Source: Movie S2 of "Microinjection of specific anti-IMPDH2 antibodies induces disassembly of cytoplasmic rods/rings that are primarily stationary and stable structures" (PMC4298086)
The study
The authors study "rods and rings" (RR), cytoplasmic structures containing the nucleotide-synthesis enzyme IMPDH2. RR form in cultured cells given drugs that interfere with GTP or CTP synthesis. The authors follow RR over time in live cells, using microinjected fluorescent antibody or, separately, GFP-tagged IMPDH2.

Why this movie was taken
It is one of the live recordings of drug-induced RR after antibody microinjection. COS-7 cells (green monkey kidney) were treated with 1 mM ribavirin for 24 h, then microinjected with rabbit anti-IMPDH2 antibody conjugated to Alexa 488 (green; labels IMPDH2, including in RR). The nucleus is stained with the DNA dye Draq5 (red). Single panel, confocal microscopy at 37°C. Recording began 10–15 min after microinjection, with one image every 10 s for 10 min; playback is accelerated 100 times. No clock is printed. Scale bar 10 µm.

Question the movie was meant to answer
How do the antibody-labelled RR behave over the recording, in position, shape, size and number, or do they stay the same?

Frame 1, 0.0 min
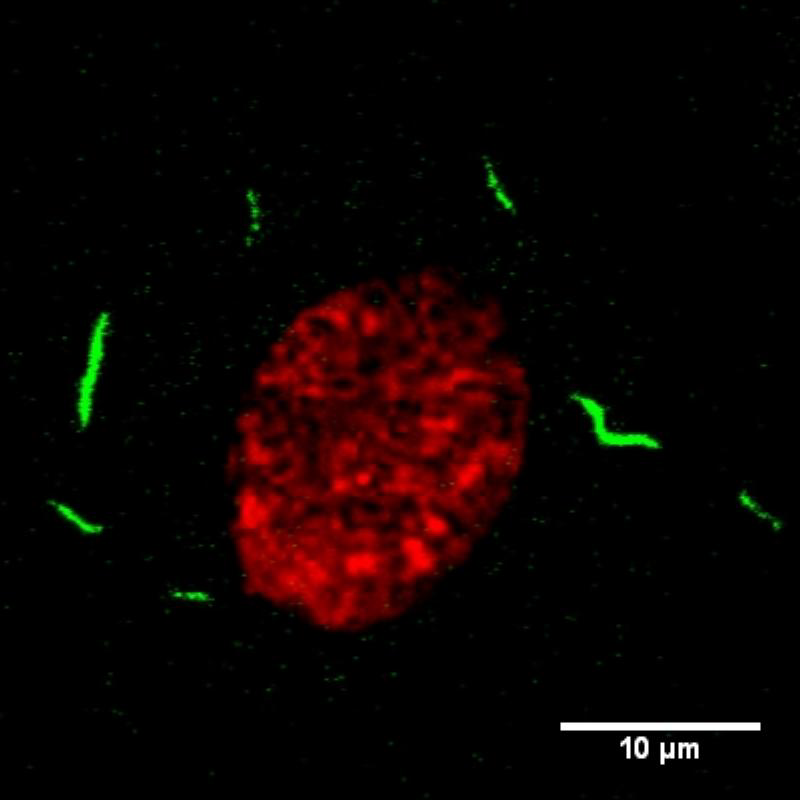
This COS-7 cell has gathered part of its IMPDH2, the rate-limiting enzyme of guanine nucleotide synthesis, into cytoplasmic rods after a day in ribavirin. IMPDH2 normally converts IMP to XMP on the way to GTP, and in unstressed cells it is mostly diffuse. Ribavirin, once phosphorylated, mimics IMP and blocks the enzyme, so GTP falls. Other work shows that IMPDH octamers then stack into filaments, which bundle into rods and rings, probably helping the cell maintain guanine nucleotide production by making the enzyme less sensitive to GTP feedback [PMC7018514].

The injected antibody marks seven separate rods and no obvious ring, all outside the Draq5-stained nucleus. They range from about 2 to 6 µm long. The thickest, brightest rod is nearly straight, while another beside the nucleus has a sharp double bend, which could be one flexed bundle or shorter rods joined end to end. The fainter, broken-looking rods may be thinner bundles, less fully labelled, or partly out of the confocal plane. Little signal lies between rods, so most detectable antibody is bound to assembled enzyme.

Assembly is therefore already well advanced. The recording asks whether these rods are fixed, or drift, bend, join, split or shrink within minutes, bearing in mind that a bivalent antibody could itself stabilise, crosslink or disrupt them.

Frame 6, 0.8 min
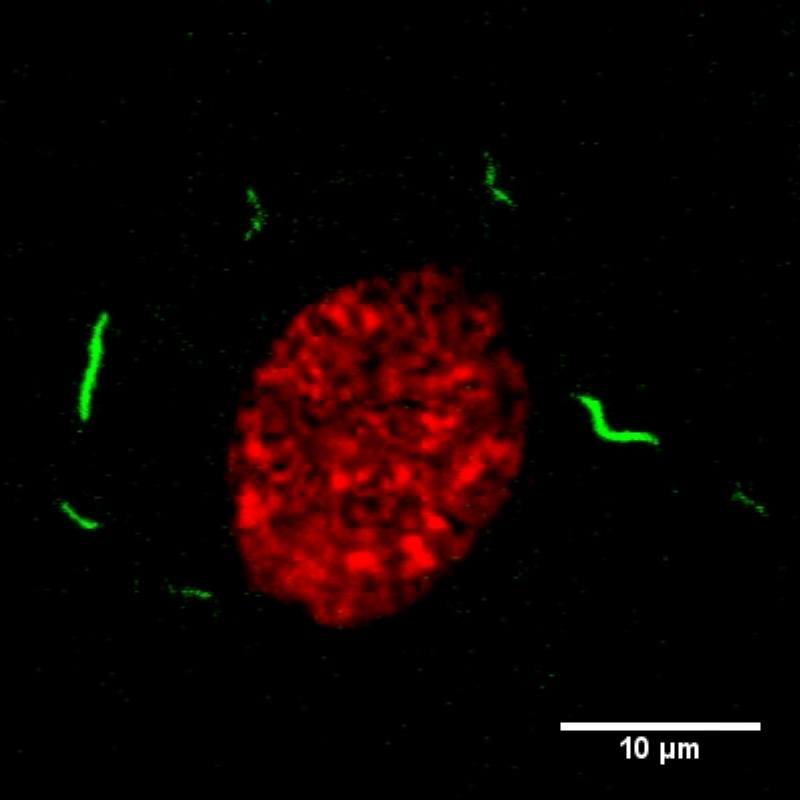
The rods keep their number and general arrangement over these 50 seconds, but they are not rigidly fixed: the thin ones flex and shift while the thick ones nearly hold still. The faint rod above the nucleus bows progressively into a shallow arc. The other thin rod above it, nearly straight at first, curves by 0.5 min and is sharply kinked near its middle by 0.8 min, so it bends gradually. The outermost rod, beyond the double-bent one, has moved roughly 0.5 µm toward the nucleus, which itself shifts by less than 0.2 µm, so this is mostly local movement rather than whole-cell drift. Cytoplasmic flow, jostling by organelles or a cytoskeletal attachment could each cause it. Thicker bundles should resist such forces better.

The double-bent rod keeps its shape, so its bends are stable on this timescale. Total labelled signal falls by about a quarter, nearly all of it before 0.5 min, and the thin rods dim most. Photobleaching or slipping out of the focal plane explains this at least as well as loss of IMPDH2. No rod has joined another or split.

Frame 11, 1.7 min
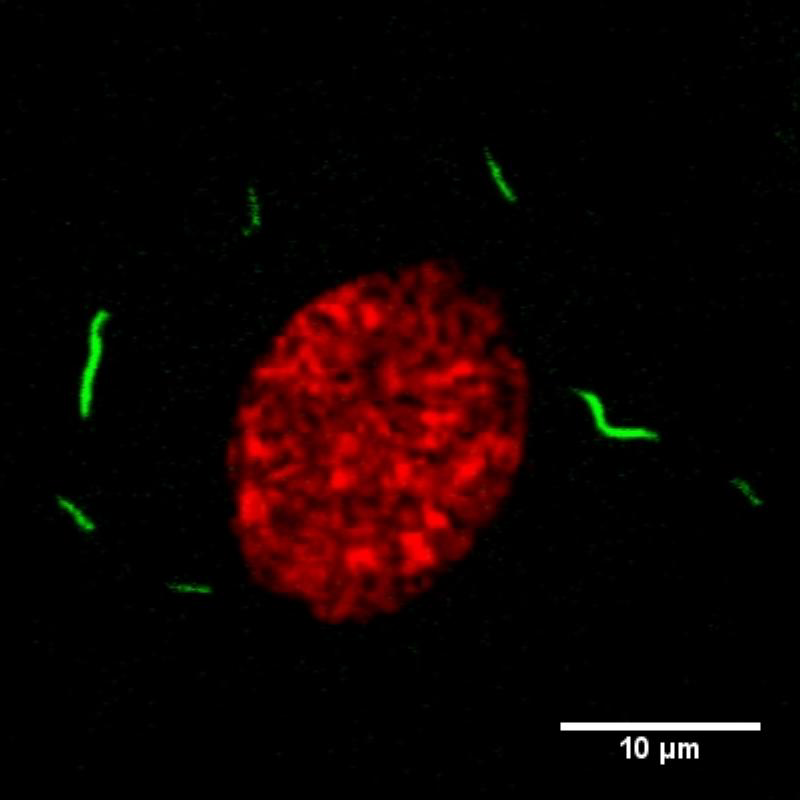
The thin rods behave like springy bundles. The kinked rod is straight again within about 20 seconds and stays so, with no break and no clear loss of length. An elastic bundle, buckled by surrounding cytoplasm and then released, would do this, and its gradual bending beforehand argues against a scanning artefact. This rod and the outermost one now look brighter than at 0.8 min, which favours focus over loss of IMPDH2 as the cause of their earlier dimming.

The bowed rod keeps its arc for most of the interval and then partly relaxes, while the short curved rod beside the thick one straightens. The thick rod is not wholly stiff, as I implied earlier: its upper end now hooks slightly. Most displacements are only a few tenths of a micrometre, partly shared with the nucleus, so directed transport is not evident. All seven rods remain separate, and the double-bent rod keeps its form.

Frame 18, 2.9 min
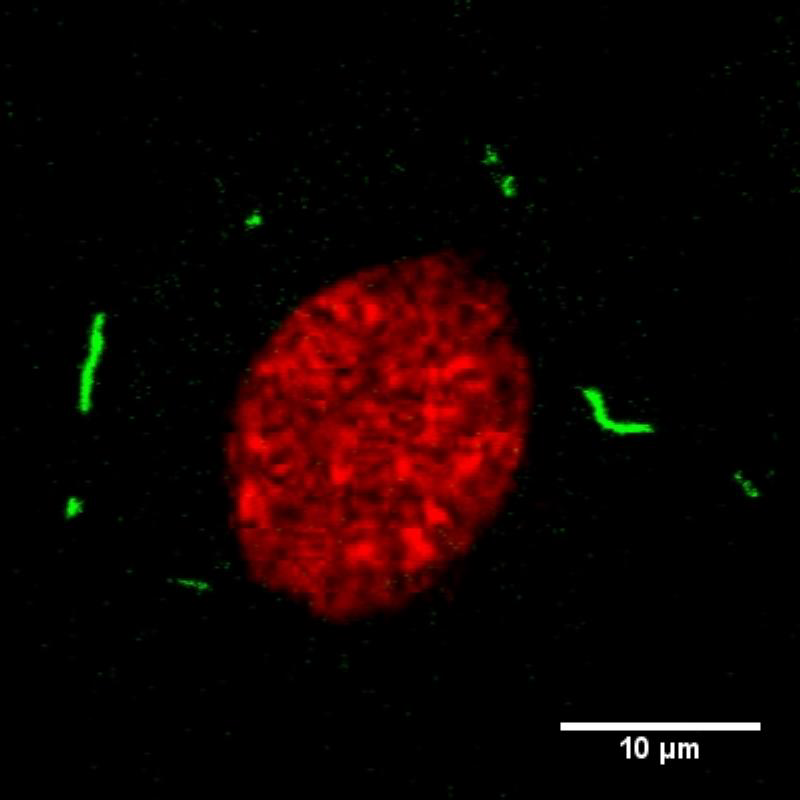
The thinner rods now show less of their length in the optical section, and tilting or a shift in depth probably accounts for part of it. The bowed rod above the nucleus shrinks to a compact spot by 2.4 min. The short rod beside the thick one follows by about 2.5 min, its remnant lying near its former middle. The bowed rod brightens as it compacts and the short one keeps most of its signal, so their IMPDH2 is gathered into a smaller area rather than simply lost. A rod seen nearly end-on would do this, but coiling or rounding up of the bundle would look similar. The Draq5 pattern in the nucleus also changes most during these first three minutes, which supports some depth shift of the whole cell.

The other upper rod thins in its middle and, by 2.9 min, appears as two spots along its original line. A break is possible, but a bowed rod crossing the plane twice would also fit. Background speckle has risen too, so weak signal probably exaggerates these gaps.

The thick rod loses its slight hook, and the double-bent rod keeps its form while moving a few tenths of a micrometre. Seven sites remain.

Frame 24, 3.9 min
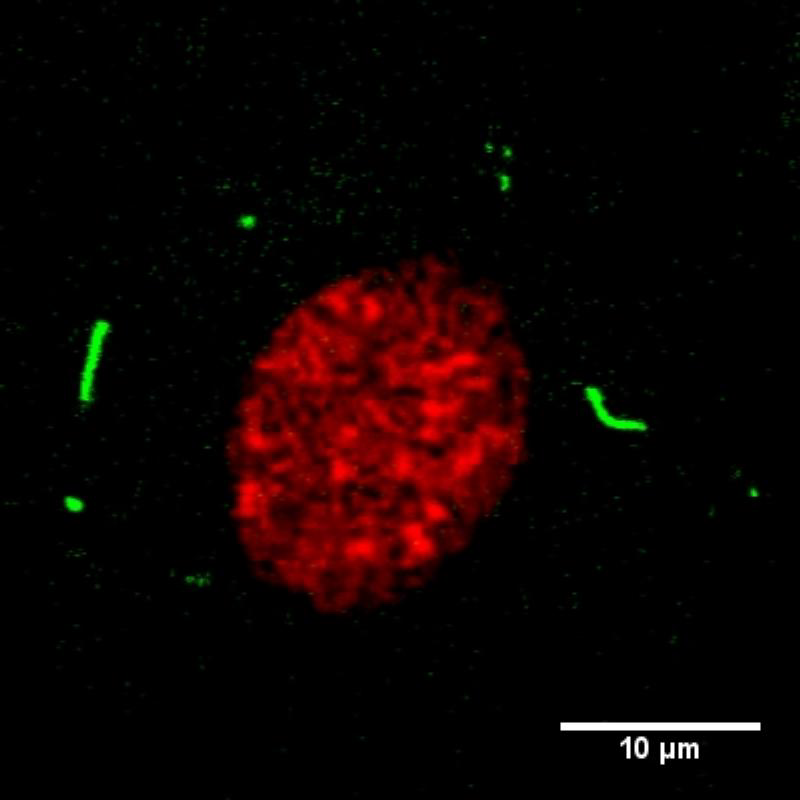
The cell keeps its IMPDH2 at the same seven sites, but less labelled enzyme lies in the optical section. The thick rod, straight throughout, shortens from about 5.2 to 4.3 µm, losing some from each end while keeping its width and brightness, so bleaching alone does not explain it. The double-bent rod trims slightly and its lower corner rounds, so that bend is less fixed than I suggested. The outermost rod dwindles to one spot at its lower end, and the rod at the nucleus's lower edge fades to speckle. The Draq5 pattern changes little now, so whole-cell defocus probably contributes less than before. Local tilting of rods and real loss of IMPDH2 from their ends both remain possible.

The bowed rod's remnant stays compact and bright. A faint second spot appears about 3 µm from it around 3.1-3.6 min, then fades. An arched bundle crossing the plane twice would do this, though a detached fragment could too. The other upper rod now shows three spots, so breakage there remains unresolved. No rods fuse.

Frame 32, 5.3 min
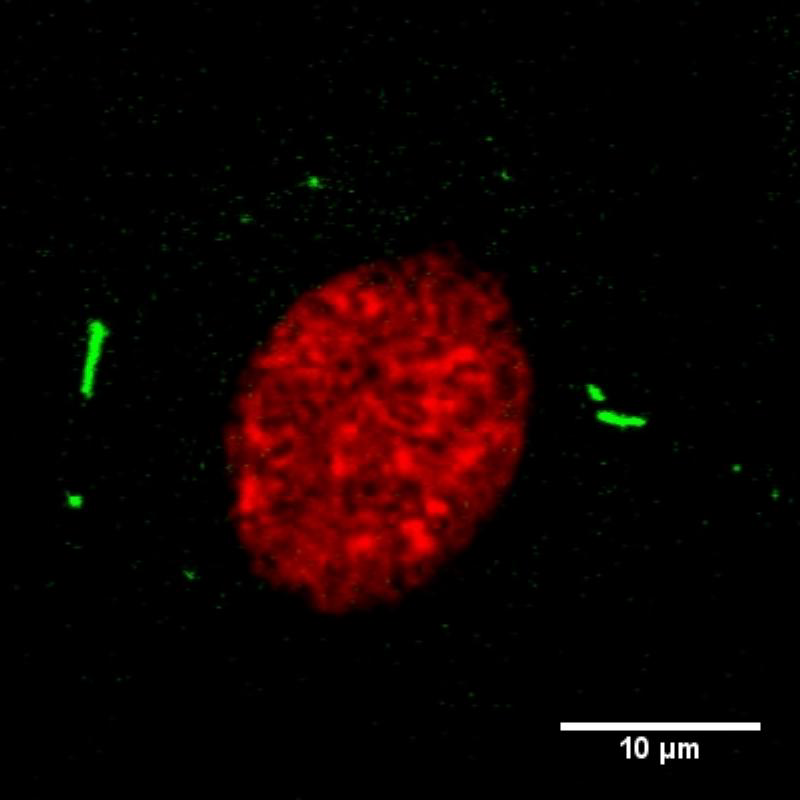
The double-bent rod, until now the steadiest of the thin bundles, separates into two segments of roughly 1 and 2.5 µm. It is still continuous at 4.6 min, shows a narrow neck by 4.9 min, and has a clear dark gap at the former bend by 5.3 min. The longer segment has shifted a few tenths of a micrometre and now reaches slightly beneath the shorter one. Breakage at a strained bend, or parting of two rods joined end to end, would fit. A connecting stretch dipping out of the optical section could look the same.

The bowed rod also seems to divide. Its compact spot becomes two by 4.6 min, about 2 µm apart and together nearly as bright as the original. The smaller stays in place while the brighter one moves away, lying about 4 µm off by 5.3 min. A fragment released from the rod and carried through the cytoplasm is a simple reading, although an arched bundle sliding through the plane could give similar spots. The outermost rod reappears as separated spots, while the other upper rod fades.

The thick rod shortens only slightly. The nuclear profile barely changes, so local rod events probably contribute more than whole-cell defocus here.

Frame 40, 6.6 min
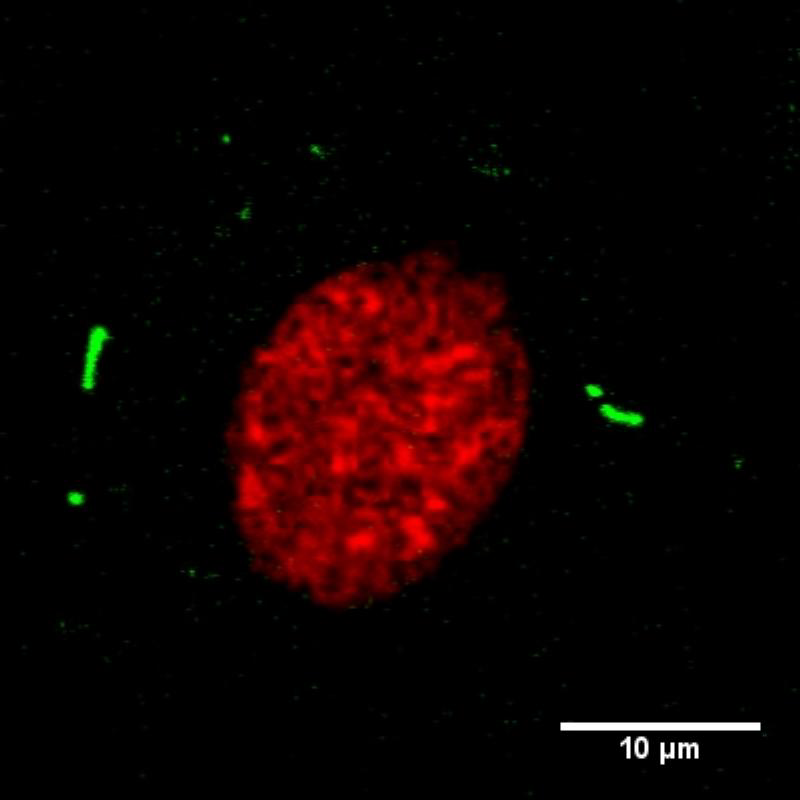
The two segments of the double-bent rod stay paired rather than drifting apart. The longer one's near end lifts, and the gap is bridged by weak signal at 5.6-5.9 min before turning dark again by 6.6 min as that segment curves. This weakens my earlier reading of breakage. A flexing bundle whose link dips out of the optical section fits, though two broken ends held close by crowded cytoplasm, or crosslinked by antibody, remain possible. The longer segment also necks near its outer end at 6.3 min and is whole again at 6.6 min.

The bowed rod's smaller remnant persists near the nucleus. The spot that left it lies nearly 3 µm farther out by 6.3 min, and one lies back inward by about 1.5 µm at 6.6 min, if these are the same object. Only one such spot is present at a time, as a mobile fragment would give; an arch moving through the plane is an alternative. A separate new spot by 6.6 min lies off that line, so its parent rod is unclear. The outermost rod brightens at about 5.9 min, with a second spot some 3 µm away, then fades to a single faint spot. That recovery must be IMPDH2 re-entering the plane or moving in, not bleaching.

The thick rod keeps its place and loses about 0.5 µm of visible length, while the short rod's remnant stays bright and nearly still. Total labelled signal has dropped by about a third since 3.6 min while the nuclear outline barely changes, so real loss of IMPDH2 from the rods cannot be excluded alongside tilt and bleaching.

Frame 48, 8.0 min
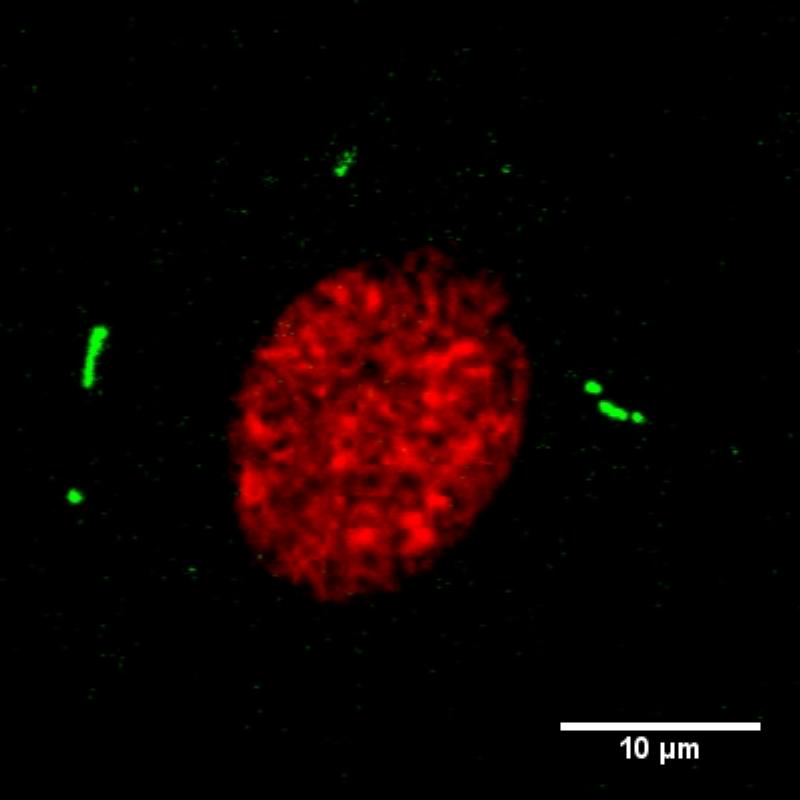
The longer segment of the double-bent rod opens a second gap near its outer end, leaving a small end piece apart at about 7.0 min. By 7.3 min a thin neck joins the pieces again, and it is still there at 8.0 min. The pieces stay in line, and the whole assembly still spans roughly 3.5-4 µm, so nothing has drifted free or visibly shrunk from its ends. A thin bundle undulating through the optical section would look like this. Breakage, with the pieces held in place by cytoplasm or antibody, is the alternative. The gap at the original bend stays nearly dark.

Above the nucleus, the faint spots fade. At 8.0 min a bright streak between 1 and 2 µm long lies about 1.5 µm from where the latest ones were. IMPDH2 entering the plane, either as a mobile fragment or as part of a moving rod, explains this more easily than new assembly within seconds, although I cannot say which rod it came from.

The thick rod holds its length at just over 3 µm, so its earlier shortening has slowed or stopped. The short rod's remnant is unchanged.

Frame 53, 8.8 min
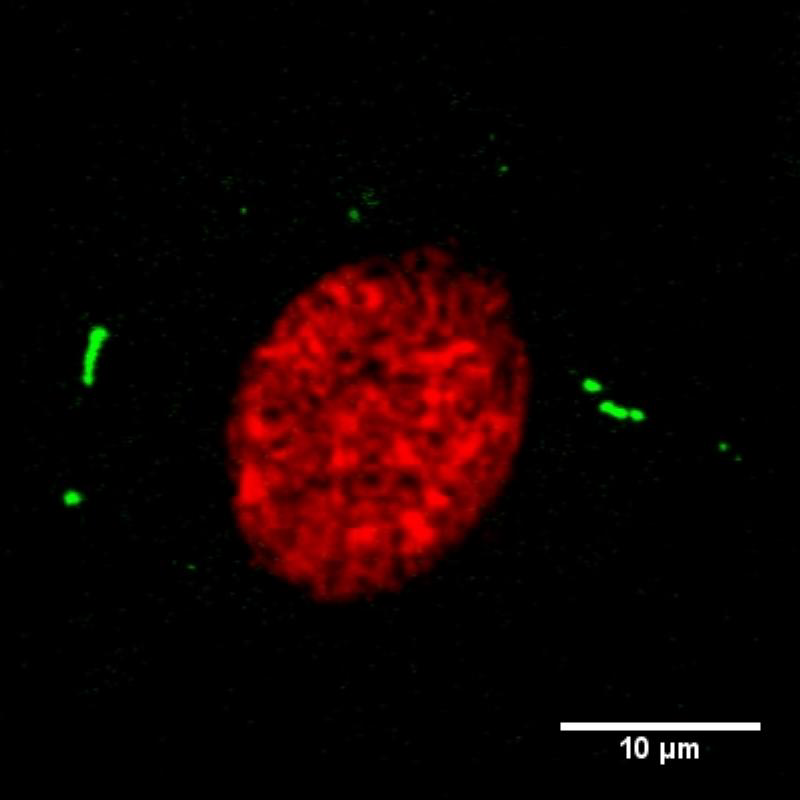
The longer segment of the double-bent rod is regaining continuity. Its small end piece, joined only by a faint neck at 8.0 min, is linked by a stronger neck at 8.3 min, and the two are almost continuous by 8.6-8.8 min. A flexing IMPDH2 bundle whose neck returns to the optical section explains this most simply, so it weakens the fragmentation reading for this site. Severed ends meeting again remain possible. The gap at the original bend persists.

Above the nucleus, the streak is gone by 8.3 min. A diffuse patch of signal then appears about 2 µm closer to the nucleus at 8.6 min, and by 8.8 min a compact spot lies nearer still. A mobile IMPDH2 fragment, or one mobile rod crossing the plane at successive points, would do this, but continuity is unproven. The outermost rod likewise shows two faint spots where there was one.

The thick rod and the short rod's remnant barely change, and the nuclear outline is stable, so these reappearances probably reflect local movement rather than assembly or loss.

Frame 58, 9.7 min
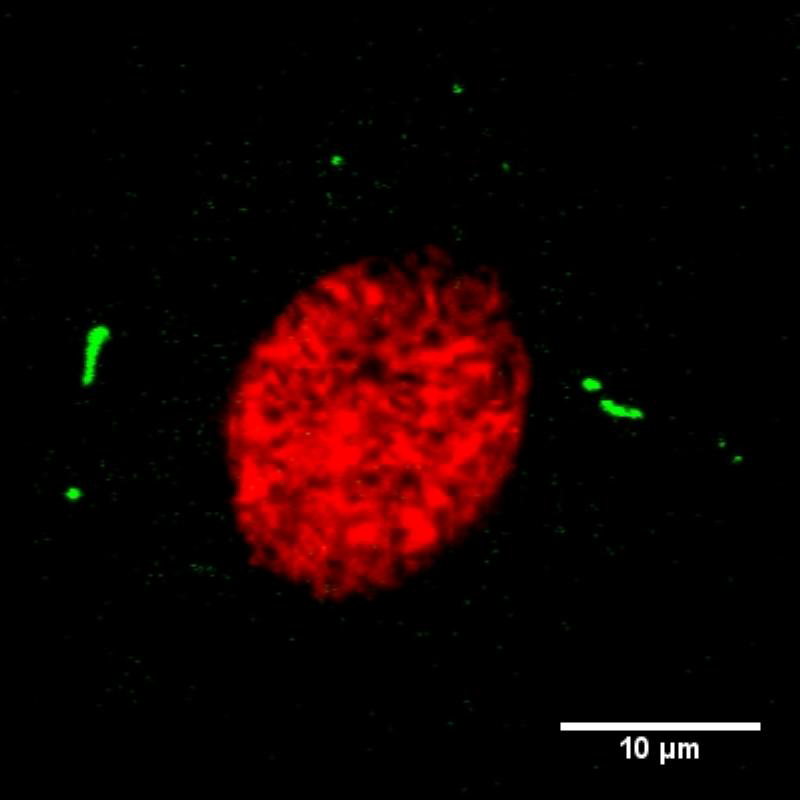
The longer segment of the double-bent rod is continuous again. Its narrow neck fills in by about 9.3 min and stays filled, with the segment still roughly 2 µm long. Return of a flexing IMPDH2 bundle to the optical section explains this better than breakage, though end-to-end rejoining is not excluded. The gap at the original bend persists, so a true break there remains possible.

Above the nucleus, a compact IMPDH2 spot moves outward by nearly 3 µm in 40 seconds, in steps of about 1.6 µm from 9.0 to 9.3 min and 1.3 µm from 9.3 to 9.7 min. Alternate images average their neighbours, so spots that seem to coexist at 9.2 and 9.5 min are probably one object at two times. A mobile fragment carried through the cytoplasm is therefore the simplest reading, although a tilting arched rod is not excluded. Another spot appears several micrometres farther out at about 9.3 min and brightens by 9.7 min, so more than one labelled piece enters the plane here.

The thick rod holds its place and length, while the short rod's remnant looks slightly smaller. Draq5 signal and background speckle both rise late, so faint brightness changes are unreliable. The persistent assemblies remain separate.

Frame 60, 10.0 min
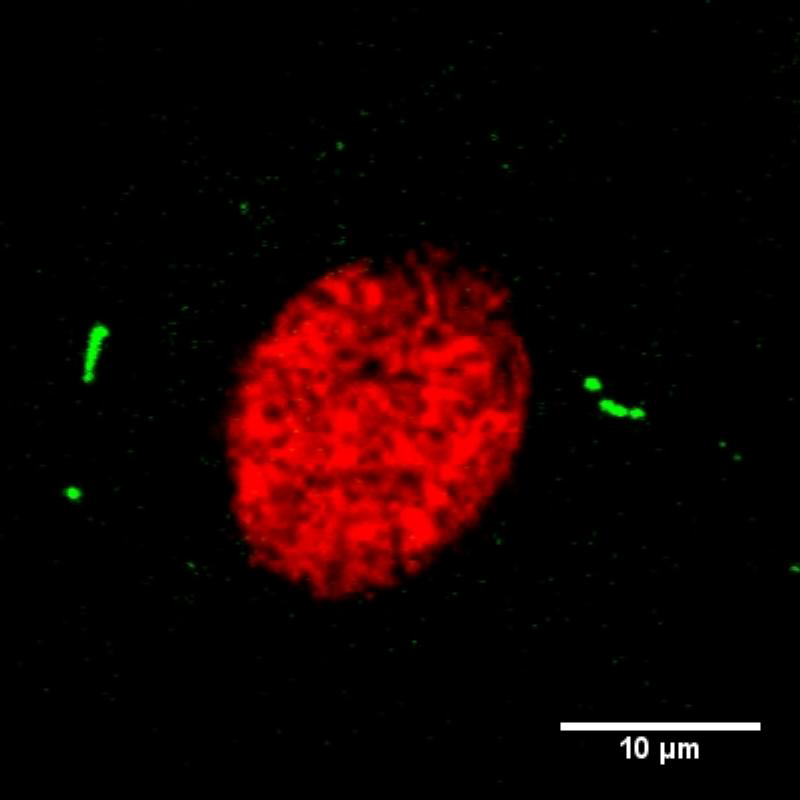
The IMPDH2 assemblies that persist end the recording separate and still flexing slightly. The longer segment of the double-bent rod narrows again near its outer end by 10.0 min, at about the same site that gapped and refilled earlier. My last note's restored continuity was therefore brief. A thin or flexible stretch moving in and out of the optical section fits this cycle better than repeated breakage and rejoining, while the gap at the original bend remains unresolved.

Above the nucleus, the moving spot lies another 0.7 µm outward and is much dimmer, and the more distant one has nearly vanished, consistent with mobile pieces leaving the plane, though bleaching could contribute. The outermost rod's two spots dim in place. The thick rod and the short rod's remnant hold steady, so the remnant's apparent shrinkage did not continue.

Over ten minutes, then, the thin rods change position and shape far more than the thick one, yet even the thick rod has lost about half its visible length. Labelled signal in the section falls by roughly 40% after 0.5 min, mostly between about 3.6 and 6.6 min. No two of the original rods fuse. A single optical section cannot separate rods leaving the plane from breakage and partial disassembly, and bound antibody may itself stabilise or weaken the bundles.

